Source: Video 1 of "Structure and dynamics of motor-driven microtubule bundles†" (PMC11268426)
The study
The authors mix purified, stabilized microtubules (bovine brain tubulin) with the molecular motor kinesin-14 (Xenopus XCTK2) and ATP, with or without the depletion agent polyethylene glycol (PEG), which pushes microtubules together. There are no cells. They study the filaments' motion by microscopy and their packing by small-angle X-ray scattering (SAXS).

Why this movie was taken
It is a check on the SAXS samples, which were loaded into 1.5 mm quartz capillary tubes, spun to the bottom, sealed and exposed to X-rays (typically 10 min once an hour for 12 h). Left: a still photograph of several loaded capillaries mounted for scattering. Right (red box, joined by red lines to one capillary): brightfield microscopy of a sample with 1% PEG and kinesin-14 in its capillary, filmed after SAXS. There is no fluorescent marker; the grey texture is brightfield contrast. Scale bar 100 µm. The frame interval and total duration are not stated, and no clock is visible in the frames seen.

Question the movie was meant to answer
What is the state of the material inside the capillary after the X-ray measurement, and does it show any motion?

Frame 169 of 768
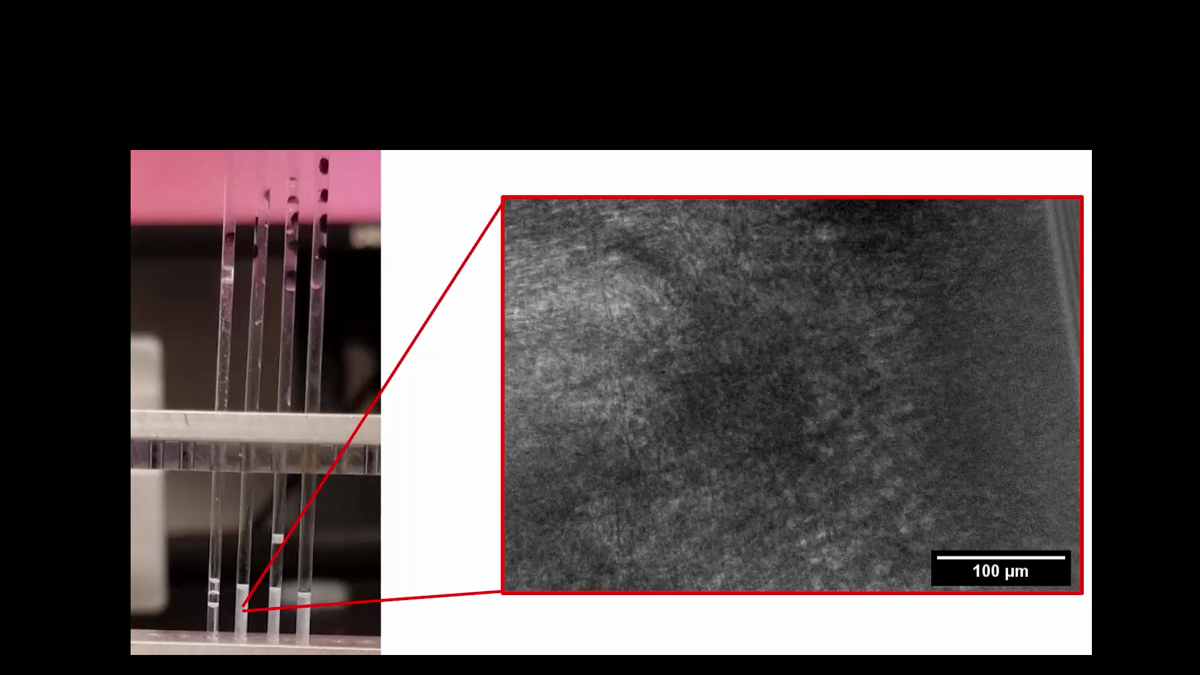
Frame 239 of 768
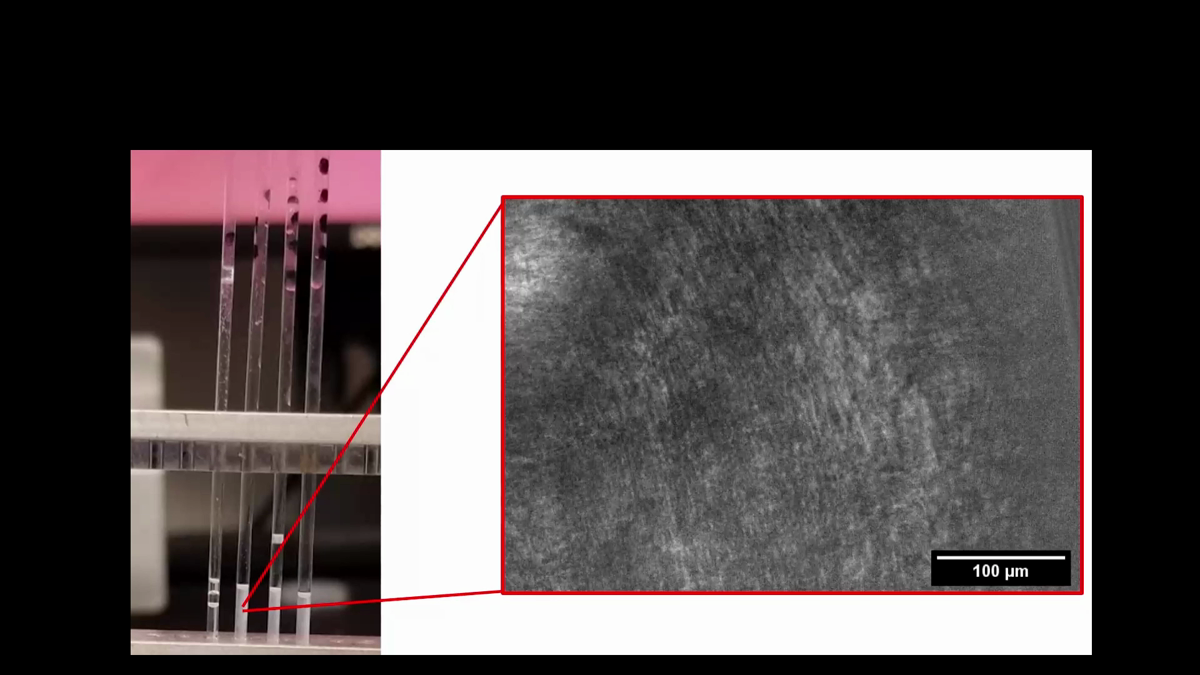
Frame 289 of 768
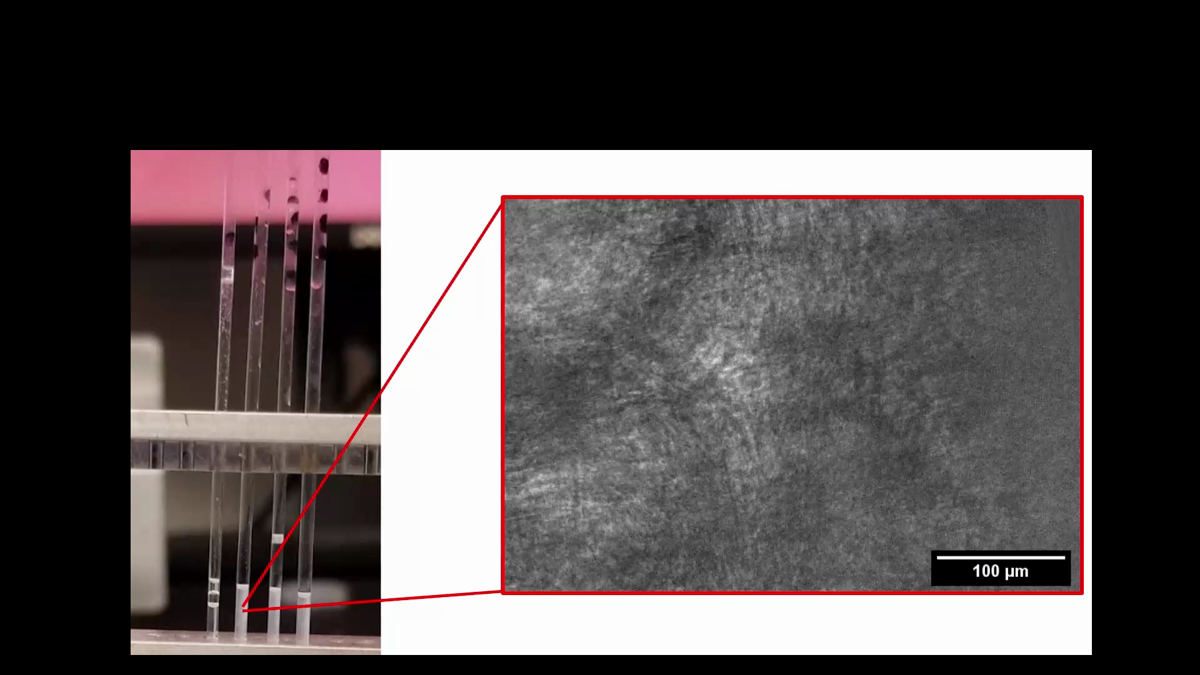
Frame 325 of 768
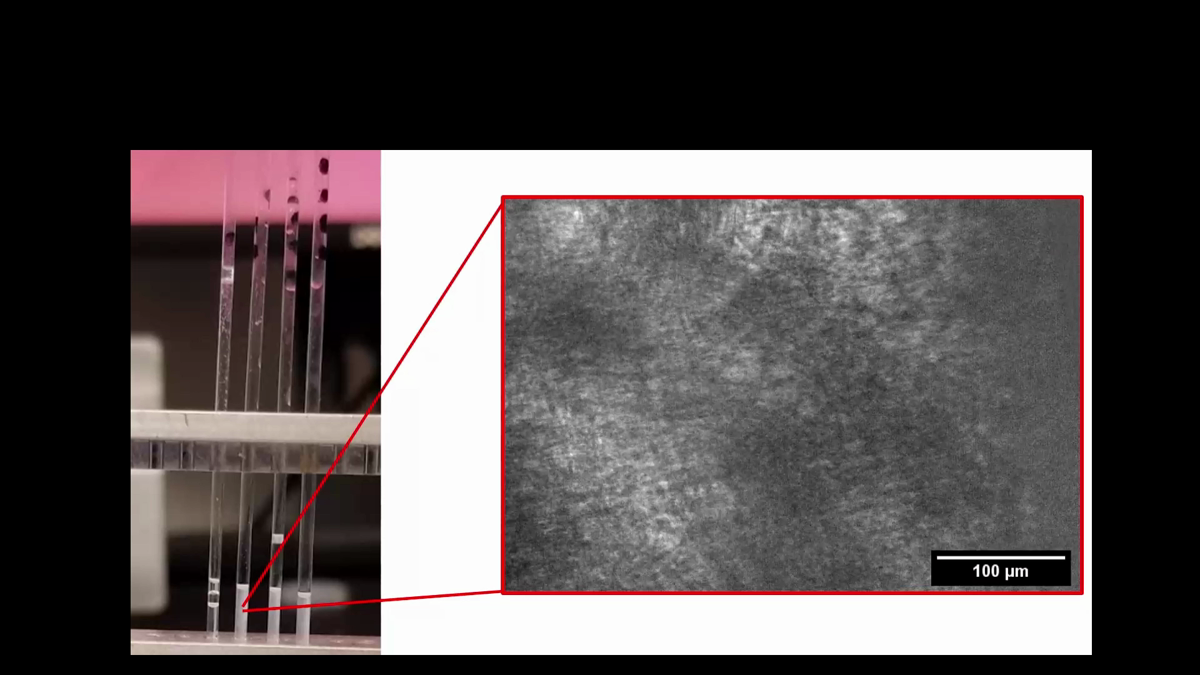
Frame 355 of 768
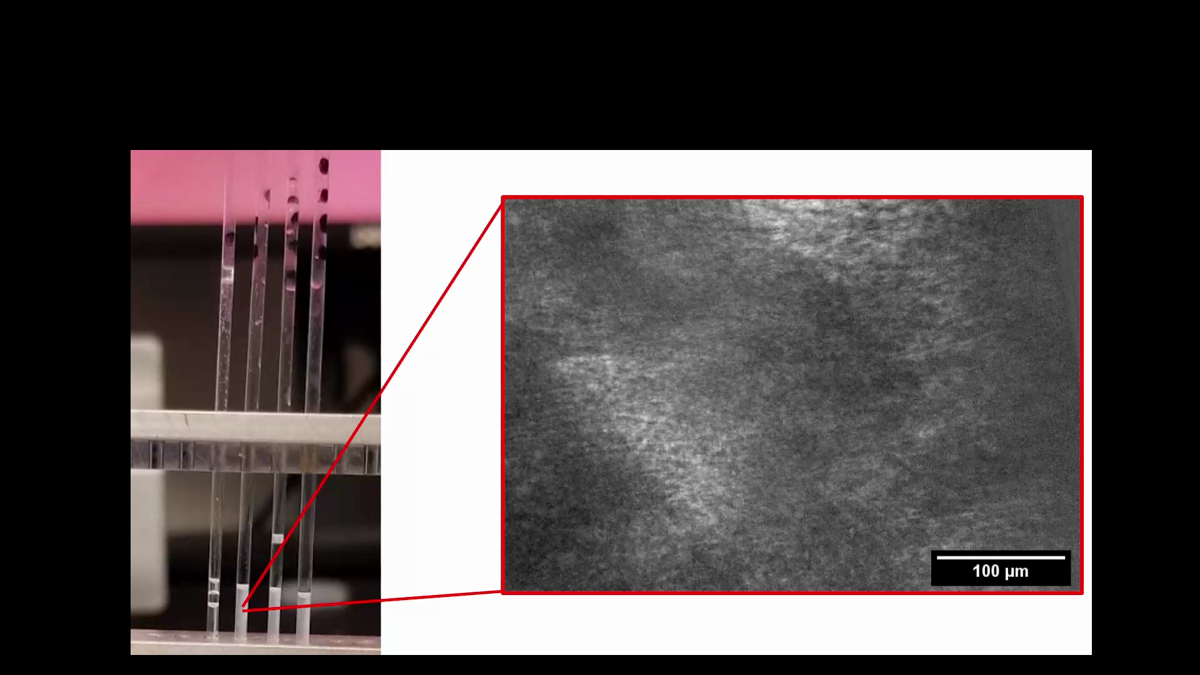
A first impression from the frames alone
Two streak sets cross repeatedly at close to a right angle: a layered sample, or bands formed across the bundles. Seen: a fine lengthwise set lies over a crosswise set as a grid several times, and the crossing looks near 90 degrees. The notes explain this as stacked layers. Unrelated layers should cross at any angle, so a repeated near-right angle would need a cause. Inference, three options: (a) a bend instability in which new order grows perpendicular to the old; (b) a plywood-like twist of the director through depth; (c) short-wavelength buckling or a banded texture across aligned bundles, as known in sheared liquid-crystal polymers, in which case the second set is not separate filaments. The right-angle preference is judged by eye.

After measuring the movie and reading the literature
Crossed microtubule streaks follow the tube's own axes
In one film of one glass capillary full of motor-driven microtubule bundles, two sets of streaks sometimes cross near a right angle, and in 61 of 65 such crossings one set lies roughly along the tube and the other roughly across it, so the angle by itself does not show that one set makes the other.

What cannot be tested comes first: there is one tube, one field, no clock and no focal stack, so neither the depth of the streaks nor the part played by the tube's optics can be settled.

The movie shows a dense microtubule and kinesin-14 material in a 1.5 mm round capillary, filmed to check activity after X-ray exposure. The first reader saw two streak sets crossing near a right angle and sought a cause within the material.

The crossings exist, though not everywhere named. Two directions are resolved at frames 111, 131 and 481; 327 and 633 are marginal and 613 shows none. Over the film 101 of 528 windows are double, and 65 of these cross at 75-90°.

That share is weak evidence for a perpendicular mechanism. The method misses shallow crossings, so a randomly angled second layer already gives 48-63%, and two unrelated moments at the same place give 80-89%. The second figure exceeds what is seen, which counts against fully independent layers: the two sets partly exclude each other.

The angle is tied to the tube. Of the 65 near-right crossings, 61 have both sets within 15° of a tube axis. The share falls from 63 of 81 to 2 of 13 to 0 of 7 as the stronger set leaves the axis. The mean spectrum peaks at about 80° and 172°, matching the wall and its perpendicular and not the pixel grid. Windows with off-axis streaks show no partner at 90°, where a 20% injected set would have shown. The crossing angles do not covary, while a positive control does. Movie 2 shows no bands across bundles; movie 4 gave too few windows to use.

So the grids are best read as material biased to two tube axes and seen in projection. Why both axes are favoured is unknown. Active microtubules can align with walls and buckle, but a round tube is also a cylindrical lens, and the faint margin beside the wall shows across-tube streaks too. Focus drift does not follow the swings.

One lead remains. The main direction alternates, anticorrelated after about 130 movie frames and correlated again after about 256, beyond simple surrogates. Bending of an extensile material is a known possible cause, but tilts do not carry over between episodes, only about two cycles are present, and frames from 721 repeat the opening.

The paper reports no direction analysis in the text read or in Figs 1-5. A flat-chamber control, depth stacks and azimuthal SAXS would decide.

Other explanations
(1) Optical anchoring: a round capillary is a cylindrical lens, so defocused texture could be drawn out along two axes (inference; no paper found). For: the weakly textured margin beside the wall has across-tube streaks (log ratio +0.42 over oblique) and its along/across balance follows the interior (r=0.62, few independent points). Against: the balance swings repeatedly while the wall fringe drifts one way (r=-0.10, -0.12). A test needs a flat chamber or an empty tube; not available. Contributes 0.4; sole cause 0.2. 
(2) Bend instability with new order perpendicular to old, in time. For: direction alternates, cos2 autocorrelation -0.31 to -0.32 at about 130 movie frames and +0.32 to +0.35 at about 256; 0 of 400 AR(1) surrogates had as low a minimum. In on-axis windows there is added power at 90°, which this also predicts. Against: the global angle passes through intermediate values in several changes; tilts do not carry over between episodes (r=0.37, -0.17, -0.64, -0.12, 12 windows each); no 90° partner in off-axis windows. Cause of the alternation 0.3; cause of the simultaneous grids 0.12. 
(3) Plywood-like twist through depth: untested in projection; 0.07. 
(4) Short-wavelength buckling or bands on bundles: against it, no 90° partner off-axis and V-H partial correlation -0.12, none in movie 2; 0.05. 
(5) Camera or compression grid: axes differ from pixel rows and columns by 8-10°, no fixed pattern; 0.03.

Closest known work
Nearest opened: PMC10165807 (passages): flow-aligned kinesin-1 microtubules buckle perpendicular to their alignment, with a confinement-set length; a kinesin-14 network forms a bundle aligned with chamber walls. Same: extensile bending and wall alignment. Differs: flat channels, light control, no capillary, no crossed sets. PMC6104062 (passages): review; confinement and wall anchoring shape active nematic flow, citing theory in cylindrical capillaries. Differs: no crossed streaks. PMC9835929 (passages): dense aligned kinesin-4 microtubules bend; alignment arises in loading or later. Differs: motor and outcome. PMC11268426: the source (opened). PMC9730755: abstract only, bending of isolated kinesin-1 bundles. Left as new: only that one kinesin-14 capillary shows direction biased to both tube axes, with alternation; cause unknown.

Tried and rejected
Tracking the two sets separately: fine texture is nearly lost between unique frames (0.136 against 0.091 baseline), so layer motions could not be compared. Single-frame two-peak detection was speckle-dominated (a stricter version gave 38% and 31% at 75-90° against 46% and 38% for a random layer), so 5-frame means were used; the two versions thus differ on which side of the random null the data fall. The first wall fit missed the wall through a tight crop and was redone. The mean-peak test first included repeated frames and was rerun without them. Correlation across angle bins shows no bump at 90° but is biased by normalisation. Net director rotation: global angle rises about 437°, but windows range from -299 to +449, so it is not claimed.

